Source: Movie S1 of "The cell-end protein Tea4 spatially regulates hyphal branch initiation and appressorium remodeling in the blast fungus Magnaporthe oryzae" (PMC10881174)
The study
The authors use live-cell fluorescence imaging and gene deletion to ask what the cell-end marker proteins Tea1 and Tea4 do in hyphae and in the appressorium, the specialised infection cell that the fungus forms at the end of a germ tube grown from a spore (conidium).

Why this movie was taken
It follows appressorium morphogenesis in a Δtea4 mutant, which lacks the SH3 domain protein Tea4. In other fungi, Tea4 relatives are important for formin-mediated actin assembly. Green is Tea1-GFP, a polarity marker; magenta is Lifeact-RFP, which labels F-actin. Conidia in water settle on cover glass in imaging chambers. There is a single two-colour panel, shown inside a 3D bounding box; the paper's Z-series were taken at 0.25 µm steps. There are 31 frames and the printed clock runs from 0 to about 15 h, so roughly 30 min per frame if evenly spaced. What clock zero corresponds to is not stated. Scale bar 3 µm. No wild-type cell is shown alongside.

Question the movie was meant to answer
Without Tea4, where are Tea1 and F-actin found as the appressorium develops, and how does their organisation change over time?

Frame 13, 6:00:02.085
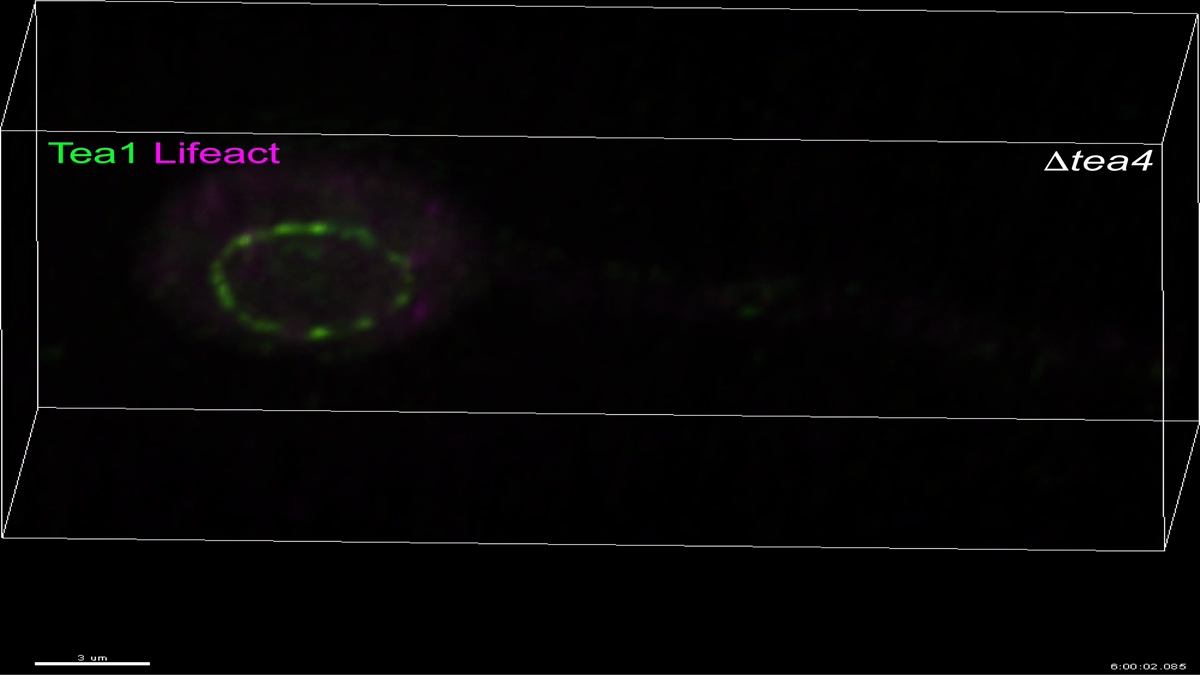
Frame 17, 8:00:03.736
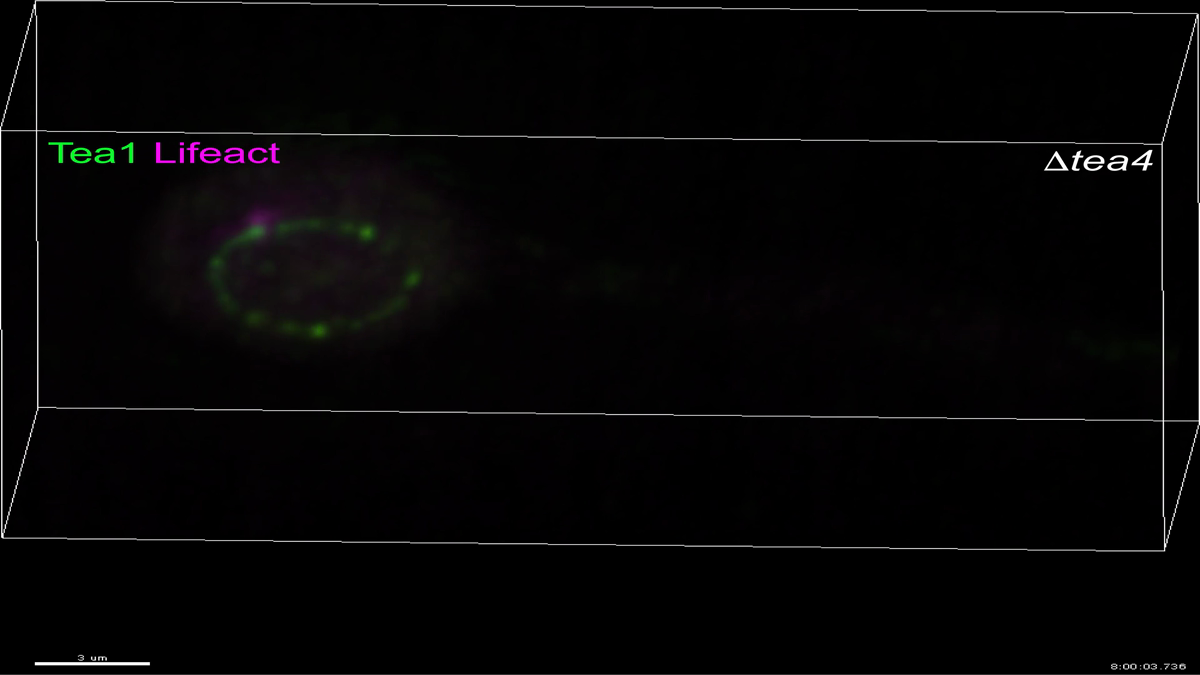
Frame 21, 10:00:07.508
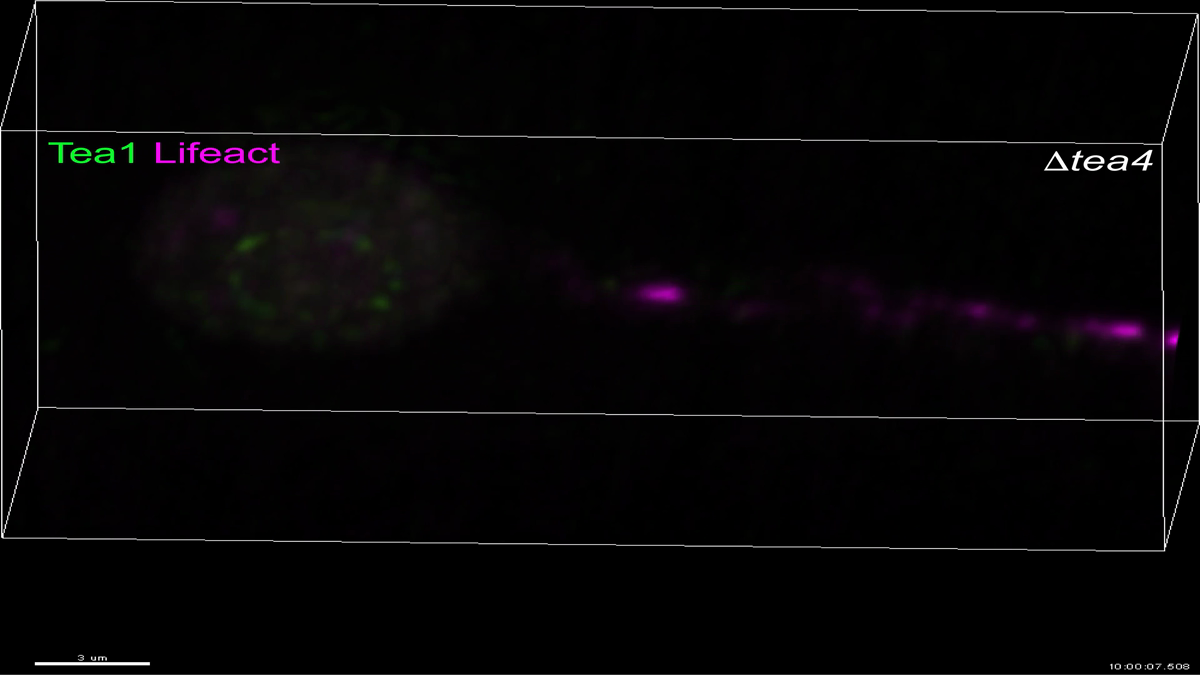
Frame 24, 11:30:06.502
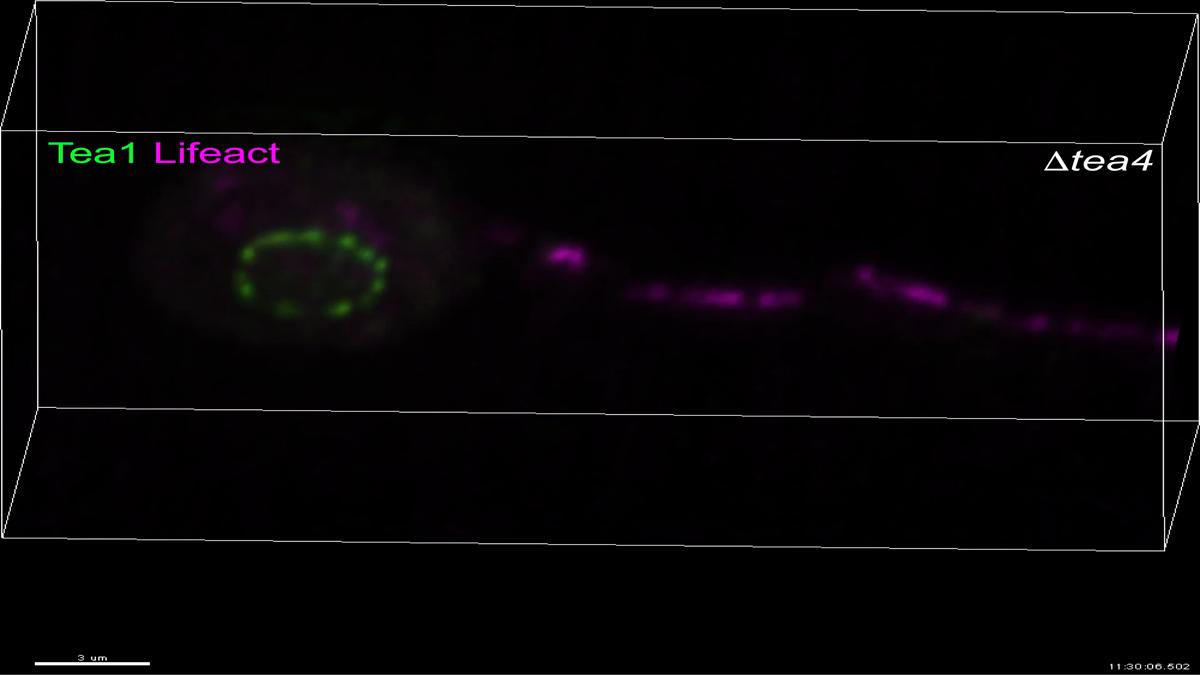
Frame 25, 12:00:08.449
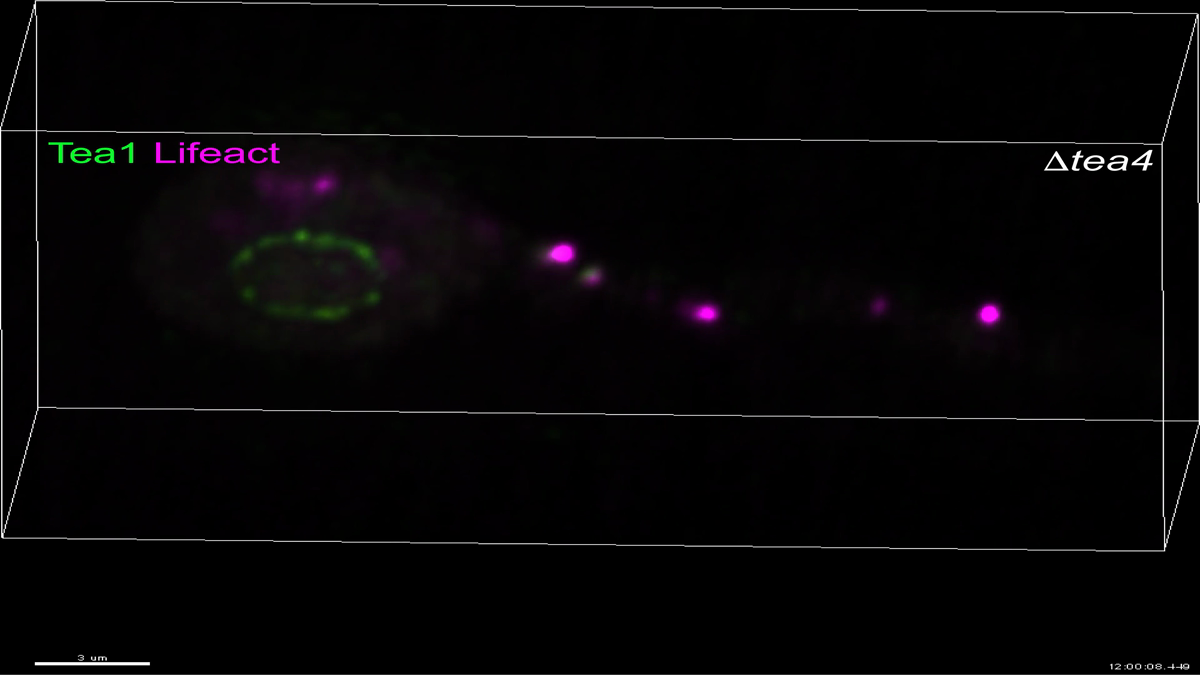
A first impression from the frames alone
The Tea1 ring contracts concentrically and keeps its shape. The frames show the ring's long and short axes shrinking by a similar fraction, each to roughly two thirds of its 5:00 value. Both ends move inward by similar amounts, so the ring centre stays near the middle of a body that does not shrink. A ring dragged by one attachment, eroded from one side or tracking a receding contact edge should become eccentric or change aspect ratio. My inference is a circumferential closure mechanism or a centred cue, for example a septin or myosin scaffold or a domain boundary shrinking around a fixed centre. This happens with no dense Lifeact ring, so any contractile actin would have to be sparse or poorly labelled. The notes record the narrowing but not its symmetry.

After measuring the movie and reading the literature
Tea1 ring shrinks evenly around a fixed centre
In the one infection cell filmed of a blast fungus lacking Tea4, a ring of the polarity protein Tea1 shrinks evenly to about two thirds of its size, in two bursts separated by a pause of about three hours, as expected if it marks the edge of the septin disc that is already known to contract.

When a blast-fungus germ tube swells into an appressorium, the polarity protein Tea1 leaves the tip and settles as a ring of nodes at the cell's base. The first reader saw this ring shrink evenly in a Δtea4 cell and proposed a circumferential closure mechanism or a centred cue. No septin, myosin or contact marker is present, so the mechanism cannot be tested here.

The observation holds in the single cell filmed (1 of 1). The long and short axes fall to 0.66 and 0.64 of their frame-11 values by frame 26, and the axis ratio stays between 0.53 and 0.554 in all 16 frames. The centre shifts under 3 px while the long radius loses 30 px. Against perfect centring, the centre drifts 4-5 px relative to the lower outline (p=0.012), still far less than the 17 px of a pinned edge. The outline does not shrink with the ring. After frame 26 the ring breaks up and its shape is no longer measurable. Constant aspect ratio is simply what a flat circle gives at a fixed oblique view: it argues against one-sided dragging or erosion in this cell but does not say what closes the ring.

Two things were missed. The ring is already contracting at frames 8-10, although faint there. And contraction is stepped: a fall, a pause of about three hours, a second fall between about 8:39 and 11:01, then a second plateau.

The paper supplies most of the explanation. In wild type, Tea1 nodes border the septin disc and come in with it, from 6.8 to 4.4 µm. In Δtea4 the authors plot septin diameter falling to a shoulder near 80% and ending near 60%, and call this surprising given the missing F-actin ring. With frame 9 as 100% this Tea1 ring pauses at 81% and ends at 60%, but frame 8 or 11 as start gives 73/54% or 91/67%. I infer that the ring follows the edge of the disc.

Lifeact has no consistent peak on the ring, yet its correlation with Tea1 reaches 0.58 in frame 24, so weak actomyosin is not excluded. One Δsep3 cell still shows a smaller, irregular Tea1 ring later. The other two movies show hyphal septa.

What may remain new is timing: in this cell the second contraction starts late but runs at 8-10 %/h, near the wild-type mean read by eye. The published mutant mean turns at about the wild-type time, which speaks against a general delay. It is a lead for single-cell reanalysis only.

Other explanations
1) Sparse or under-labelled actomyosin supplies the force: about 35%, compatible with the main reading. For: less Lifeact, not none (Fig 2E, 2I); Lifeact-Tea1 correlation reaches 0.58 in frame 24, during the end of the second fall. Against: no consistent Lifeact peak at the ring. Myosin untested. 2) Assembled septin is strictly required for a closing ring: about 20%. Against: in the one Δsep3 cell of Fig 2A a nodal Tea1 ring is present and smaller in later stills, but irregular and mislocalised. 3) Domain boundary or membrane cue, with nodes redistributing rather than being pulled: about 30% as a mechanism; nodes cannot be followed at 30 min. 4) Tilt, focus or zoom change: under 3%; both axes shrink equally while the outline does not. 5) Bleaching: under 2%; contrast 24.0 at frame 24 against 24.5 at frame 13. 6) Ring tracking a shrinking contact area: about 10%; the contact area is unlabelled, only the outer outline is seen to be stable. 7) One-edge pinning or one-sided erosion: under 5% in this cell; the body-corrected 4-5 px drift is against perfect centring but too small for pinning. Mechanism probabilities overlap.

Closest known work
Nearest, opened: PMC10881174 (source). Same: contraction of the septin disc in Δtea4 without a conspicuous F-actin ring, and narrowing of the Tea1 ring in wild type. Left as new: only the symmetry measurement and the stepped single-cell Tea1 trace in Δtea4. PMC11808454 (opened by keyword): review; septin ring scaffolds F-actin, confines Tea1, and constricts further on leaf to 0.9-1.1 µm; no Δtea4, no symmetry. Dulal et al. 2021 (J Cell Sci) is the likely primary source on disc contraction, known only through citations here; not found in PMC searches and not opened, so it may already contain single-cell traces. PMC11213810 (not opened; abstract opening seen): general background.

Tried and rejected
First ellipse script printed nothing. The second locked on to the white bounding-box line and was discarded. The third masked the line and bounded the fit; concentric sums agreed on size. The body-ellipse fit sat on a bound in y, so only its x-extent and bottom edge are used. The colour-purity check at the germ-tube tip was contaminated by overlay and not used, so no unmixing was done. Tilt, zoom and bleaching were tested and rejected as explanations.

